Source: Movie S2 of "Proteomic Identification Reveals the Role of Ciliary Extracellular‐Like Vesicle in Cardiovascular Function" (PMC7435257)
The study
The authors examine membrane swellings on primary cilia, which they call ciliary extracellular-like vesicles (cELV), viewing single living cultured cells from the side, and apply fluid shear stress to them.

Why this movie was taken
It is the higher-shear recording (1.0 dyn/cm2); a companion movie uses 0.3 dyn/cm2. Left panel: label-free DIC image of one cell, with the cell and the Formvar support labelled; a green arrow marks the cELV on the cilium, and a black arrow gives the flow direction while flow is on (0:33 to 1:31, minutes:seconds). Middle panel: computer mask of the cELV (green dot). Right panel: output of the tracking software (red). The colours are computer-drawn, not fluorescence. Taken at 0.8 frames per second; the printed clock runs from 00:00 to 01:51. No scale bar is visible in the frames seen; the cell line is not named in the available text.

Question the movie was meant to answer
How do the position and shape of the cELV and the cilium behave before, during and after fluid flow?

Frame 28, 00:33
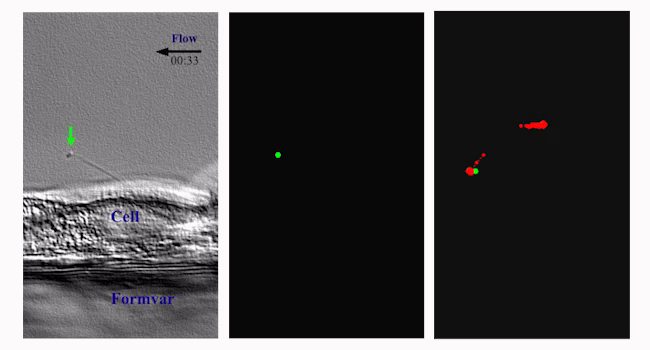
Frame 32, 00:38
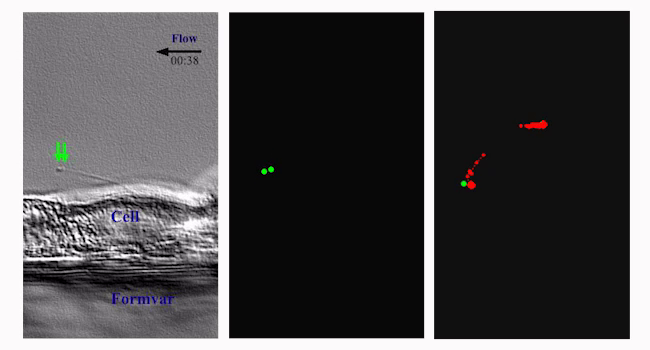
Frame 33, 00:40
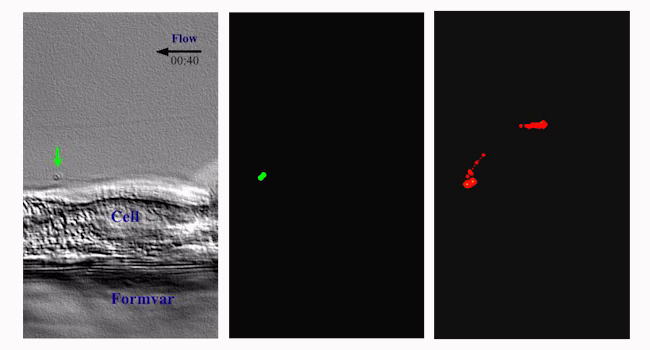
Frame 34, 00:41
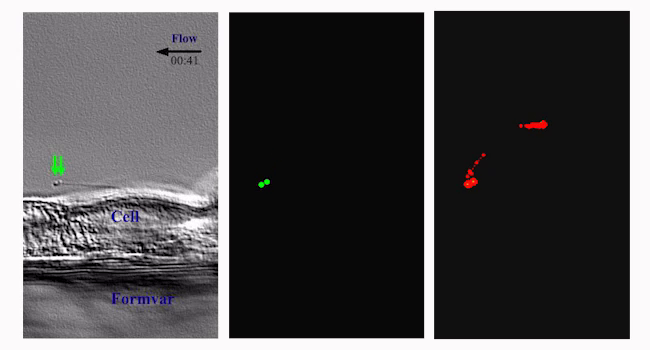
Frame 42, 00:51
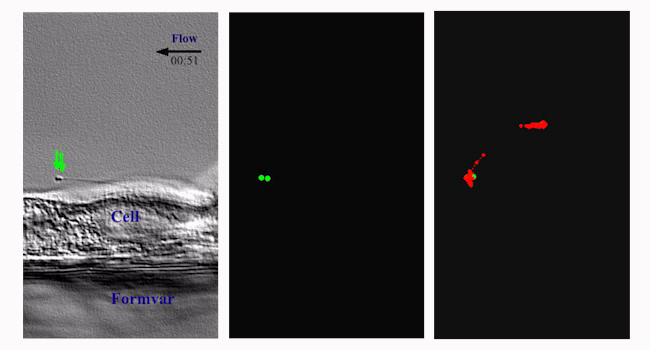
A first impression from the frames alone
The cELV becomes two lobes only while it is held in flow, and is single again on release. Seen: the cELV is one rounded bead throughout the pre-flow period. It is still marked as one in transit at 0:33, is paired for nearly all of the held-flow period (joined into one outline at 0:40), and is one compact body again at 1:31, with a briefly irregular outline at 1:32. Inference from the timing: a freely swinging tip moves partly with the fluid, while a tip held in place meets the full relative flow. Lobes that appear only once the tip is held therefore suit drag-driven, reversible constriction or stretching of soft membrane. Two permanent swellings aligned along the line of sight at rest and exposed by rolling would give the same pictures, and DIC edge shading can exaggerate a pair. If the change is real deformation, the cELV would be a soft body that reversibly changes shape with shear. If it is two swellings, the resting count of cELVs per cilium seen from one side is too low.

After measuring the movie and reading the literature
Paired ciliary bead under flow: already reported
In one cilium the tip bead looks double in 44 of 46 frames under flow and in none of 27 before it, which the paper already reports; because the bead's microscope shading flips at the same moment, the movie cannot tell a bead reshaped by flow from two small beads seen at a new angle and focus.

What cannot be tested comes first. This is one cilium in one flow episode, with no depth information and no second cycle, so the cause of the doubling is untested.

The appearance itself is real. A primary cilium carries a small bead, the cELV, at its tip. In the DIC panel two dark lobes are found in 0 of 27 frames before flow, 38 of 45 while the cilium is bent by 1 dyn/cm2, and 3 of 17 afterwards; a stricter rule gives 0/27, 34/45 and 1/15. The lobes lie about 3.75 px apart, roughly 0.6 um by the Fig S1a scale bar. 'Only while held in flow' is slightly too strong: frame 75, with flow off and the cilium past upright, still has two equal lobes, and frame 74 is a defocused ring pattern.

The bead's DIC shading inverts as the cilium goes over, while the cell's does not. A pair is seen in 46 of 47 inverted frames and 2 of 41 with resting shading. The bead has probably moved through focus, so pictures at rest and in flow are different views, and a change in outline cannot be read directly as a change in shape. This does not settle the matter, because shading and flow change almost together. Frame 28 is inverted, in flow and single, which counts against a purely optical account; frames 74-75 could be either optics or slow relaxation.

I favour two adjacent swellings, or a fixed two-lobed body, lying near the line of sight at rest (about 55%). Spacing is nearly constant while lobe tilt wanders from -16 to +19 degrees without following the cilium. The alignment at rest is assumed: no resting frame resolves a pair, and my toy model says an in-plane pair should survive modest defocus. Soft deformation (about 20%) and arrival of a second bead (about 18%) remain open. None of 3 other movies repeats the clean change; two show related multiple beads in flow, and low-shear Movie 1 stays single.

The paper already reports it: multiple cELV at the tip during bending, in this movie, with a second kymograph band and reversible circularity and perimeter changes plotted. What I can add is caution. The displayed masks are dots of near-fixed size, one at rest and two in flow, so the plotted shape change may mostly record how many dots were drawn; that is inference, as the raw segmentation is not available.

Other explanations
1. One soft swelling drawn into two lobes by drag and recovering (first reader; the paper also claims a shape change): about 20%. For: timing fits flow; single in transit at frame 28 and paired once held, as that reader argued; brief persistence could be relaxation. Against: lobe tilt wanders instead of following cilium or flow; spacing is constant; the polarity flip confounds any reading of outline.
2. A second swelling forms at or reaches the tip in flow, then merges or leaves (the paper's 'multiple cELV'; Movie 8 'induction'): about 18%. For: beads appear in flow in Movie 8; a cELV moves along the shaft in Movie 1; frame 28 is single. Against: the pair is there by frame 29, one frame later, and no second bead is seen travelling on the shaft.
3. DIC or defocus doublet of one round bead: about 7%. Against: simulated single beads gave no side-by-side dark lobes, and the lobe axis varies over 35 deg although the shear axis is fixed. The model is a toy with assumed optics, so this is not excluded.

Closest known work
PMC7435257 (source; opened by passages, figures and supplements): same cilium, same single-double-single course, plotted and read both as multiple cELV and as shape change. Left over here are only cautions: the polarity flip, the two late frames and the dot-like masks.
PMC8077156 (opened by passages): same group, ciliary vesicles released by shear, mean about 144 nm; no reversible doublet in the passages read.
PMC9438925, PMC8492061, PMC6219037 (search openings only, not opened): vesicle release and tip excision; no reversible doublet in flow mentioned there.

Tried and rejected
Mask area or shape as a measure of deformation: rejected, near-fixed dots. Lobe area against resting bead area: signal area rose from 41 to 63 px, but focus state changed too, so it cannot test conserved volume; taken at face value a larger area would also fit added material. Polarity against pairing: strong association, but nearly collinear with flow, with frame 28 an exception; cannot decide cause. Detector on Movie 1 first fouled by cell-edge contrast, then restricted. Lobe tilt against cilium angle: no significant correlation. Spacing against cilium angle: rho 0.32, p 0.050; tilt against time: rho -0.32, p 0.052; both borderline and not relied on. Whole-view inversion: not found, though cell correlation falls to 0.68 and stays below pre-flow values afterwards, so some cell shift or focus change is likely. DIC simulation is illustrative only.

